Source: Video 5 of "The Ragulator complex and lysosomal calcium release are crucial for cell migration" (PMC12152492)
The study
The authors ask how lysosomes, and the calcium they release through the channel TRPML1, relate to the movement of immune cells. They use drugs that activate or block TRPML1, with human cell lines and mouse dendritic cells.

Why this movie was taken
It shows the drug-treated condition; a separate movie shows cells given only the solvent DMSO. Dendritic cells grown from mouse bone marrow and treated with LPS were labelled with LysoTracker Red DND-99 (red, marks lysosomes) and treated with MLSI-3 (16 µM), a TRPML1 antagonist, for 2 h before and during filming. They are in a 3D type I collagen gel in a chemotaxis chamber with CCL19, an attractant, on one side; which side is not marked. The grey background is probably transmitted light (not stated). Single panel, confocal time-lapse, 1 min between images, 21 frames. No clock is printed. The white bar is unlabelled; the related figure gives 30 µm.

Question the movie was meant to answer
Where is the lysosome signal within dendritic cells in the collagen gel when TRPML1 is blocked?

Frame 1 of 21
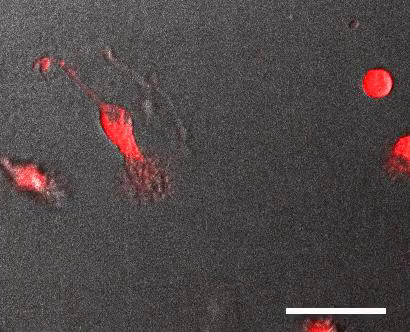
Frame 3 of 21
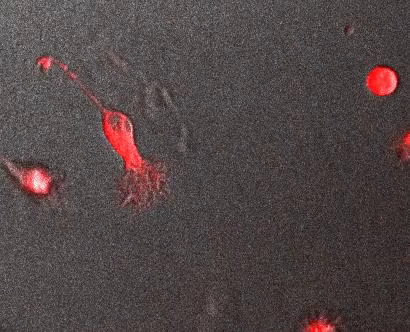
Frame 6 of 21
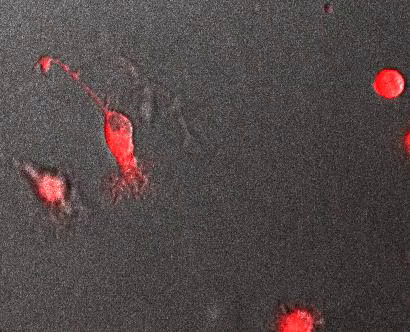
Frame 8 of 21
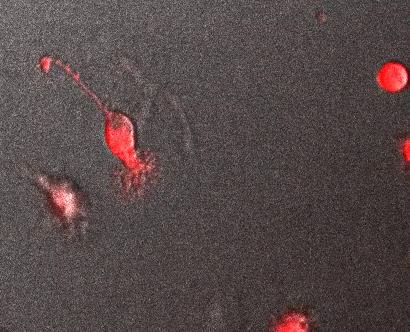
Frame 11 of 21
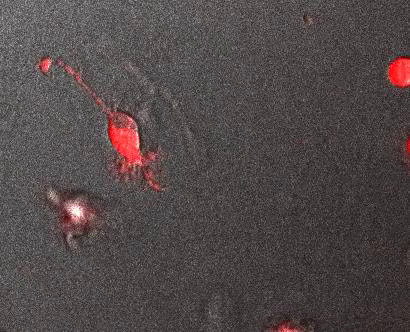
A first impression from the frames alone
Most acidic organelles lie ahead of the pale rear zone, not behind it. Seen: LysoTracker signal fills the body on the front side of a pale zone next to the tail throughout; only a thin rim, beads along the tail and a labelled tip lie behind. Established: LPS-matured dendritic cells are reported to keep their main lysosome cluster at the rear, and the cell in the DMSO movie showed that order. Inference: blocking TRPML1 may loosen rear clustering, or the microtubule-organising centre of this cell may lie ahead of the nucleus. This is one cell and the pale zone is not proven to be the nucleus.

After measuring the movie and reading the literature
Lysosomes sit ahead of the likely nucleus
In one drug-treated dendritic cell that hardly moves forward, most of the cell body's acidic-organelle signal lies on the front side of a pale, nucleus-sized zone beside the tail; one solvent-treated cell shows the reverse, but untreated dendritic cells are already known to take up either order, so no drug effect can be claimed.

The observation holds in one cell; its cause is untested. The tests it needs, a DNA dye, a centrosome marker and more labelled MLSI-3 cells, do not exist in this material.

In the one sharp MLSI-3-treated dendritic cell, a pale pocket sits beside the tail junction in all 21 frames, and bright LysoTracker signal fills the body between it and the branched fan. A median of 92% of body signal lies ahead of the pocket's centre (84-96%), or 86% with part of the beaded tail counted as rear. The red channel is clipped, which understates this contrast. At half level the pocket covers about 41 um2, a nucleus's size, though a strict threshold gives only 12.7 um2. That it is the nucleus is inference.

One DMSO cell shows the reverse in frames 1-8: 7-17% of signal ahead of a hand-placed pocket, at most 34% over other placements. A second, round DMSO cell shows no consistent order, so a rear cluster is not a uniform feature of controls. The score is 1 of 1 MLSI-3 cell against 0 of 1 DMSO cell. The cells also differ in behaviour: the first DMSO cell's cluster travels 50 um, while the MLSI-3 cell is anchored and its fan does not advance. 'Ahead' in the treated cell therefore means towards the fan.

The same organelle order is known without the drug. Dendritic cells following CCL19 through collagen place the centrosome ahead of the nucleus in about 20% of cells in low-density and 60% in high-density gels, and lysosomes were reported ahead of the nucleus under agarose (PMC12307229). The source used 1.5 mg/ml collagen, so this order would be a minority but not rare. The simplest reading is a stalled, elongated cell in that organelles-first state. What is left as new is a single live example under MLSI-3.

The source says lysosomes stay at the trailing edge under MLSI-3 and plots an unchanged tail/body area ratio, about 0.18-0.19, N = 8. Its source data show raw line profiles for the two conditions. The movie does not contradict this: tail and tip are labelled, and the authors describe 'a subset' at the uropod. But the ratio lumps the whole body, so it cannot say whether the main pool lies in front of or behind the nucleus. In the cell they chose to show, it lies in front of the pale zone, so 'trailing edge' is a loose description of it.

I rate a real TRPML1 effect on this order at about one in eight.

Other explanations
1. TRPML1 block makes this order commoner, directly or through a weakly contracting, stalled rear (about 12%). For: the one scorable DMSO cell is reversed; MLSI-3 lowers phospho-MLC in THP1 cells (significant at 32 uM, ns at 16 uM, the dose used here; Fig 1G) and slows dendritic cells (Fig 1H). Against: 1 cell against 1; the second DMSO cell does not show a rear cluster either; roughly a fifth of untreated cells may show the order with no drug; tail/body area ratio is unchanged, N = 8, although it cannot see order inside the body; the source cites normal lysosome position without TRPML1.
2. The pale zone is a vacuole or macropinosome (about 10%). For: no DNA dye; no decisive nuclear outline in transmitted light. Against: it lasts 20 min, is nucleus-sized at half level and no other pale area is seen in the body, though clipping could hide one.
3. Optical or display effect, single plane or haze (about 6%). For: clipping. Against: the pocket is in every frame and clipping lowers contrast.
4. A non-acidic rear lysosome pool, invisible to LysoTracker, is not excluded; it is compatible with any of the above and would narrow 'lysosomes' to 'acidic organelles'.

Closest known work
Nearest: PMC12307229 (opened; text passages, figures not seen). Mature dendritic cells in CCL19 gradients in collagen are MTOC-first in 20% (low density) and 60% (high density); Golgi and lysosomes lie in front of the nucleus under agarose. Same: cell type, cue, gel type, organelle order. Differs: confinement as the cause, no TRPML1 drug, nuclear and MTOC markers. Left as new: only one example of this order under MLSI-3, held 20 min in a live stalled cell.
PMC8184920 (opened), same group: acidic-dye lysosomes in the cell body as well as the rear; LAMP1 at the uropod. No order relative to the nucleus in the passages read.
PMC8487646 (opened): Rab7b links TRPML1 to myosin II at the rear; knockout in microchannels.
PMC13503823 (opened): endo-lysosomes at the uropod of T cells; TRPML1 axis controls speed.
Bretou et al. 2017: not opened; known only as cited. PMC7265309 and PMC9179490: seen in search only.

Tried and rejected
A straight tail-tip-to-body kymograph showed no pocket dip in the MLSI-3 cell because the axis cuts the curved body obliquely; it was not used for order. The Video 6 pocket was placed by hand, with nine alternatives. The strict-threshold pocket area (12.7 um2) is smaller than the half-level one (41 um2); both are given. The second DMSO cell was tested for a rear-placed cluster and showed none. Video 3 (MLSI-3, unlabelled) has a granular swelling near the tail junction in some frames, but nucleus and lysosomes cannot be told apart, so it was not counted. Searches for a TRPML1 effect on organelle order in leukocytes gave nothing closer.

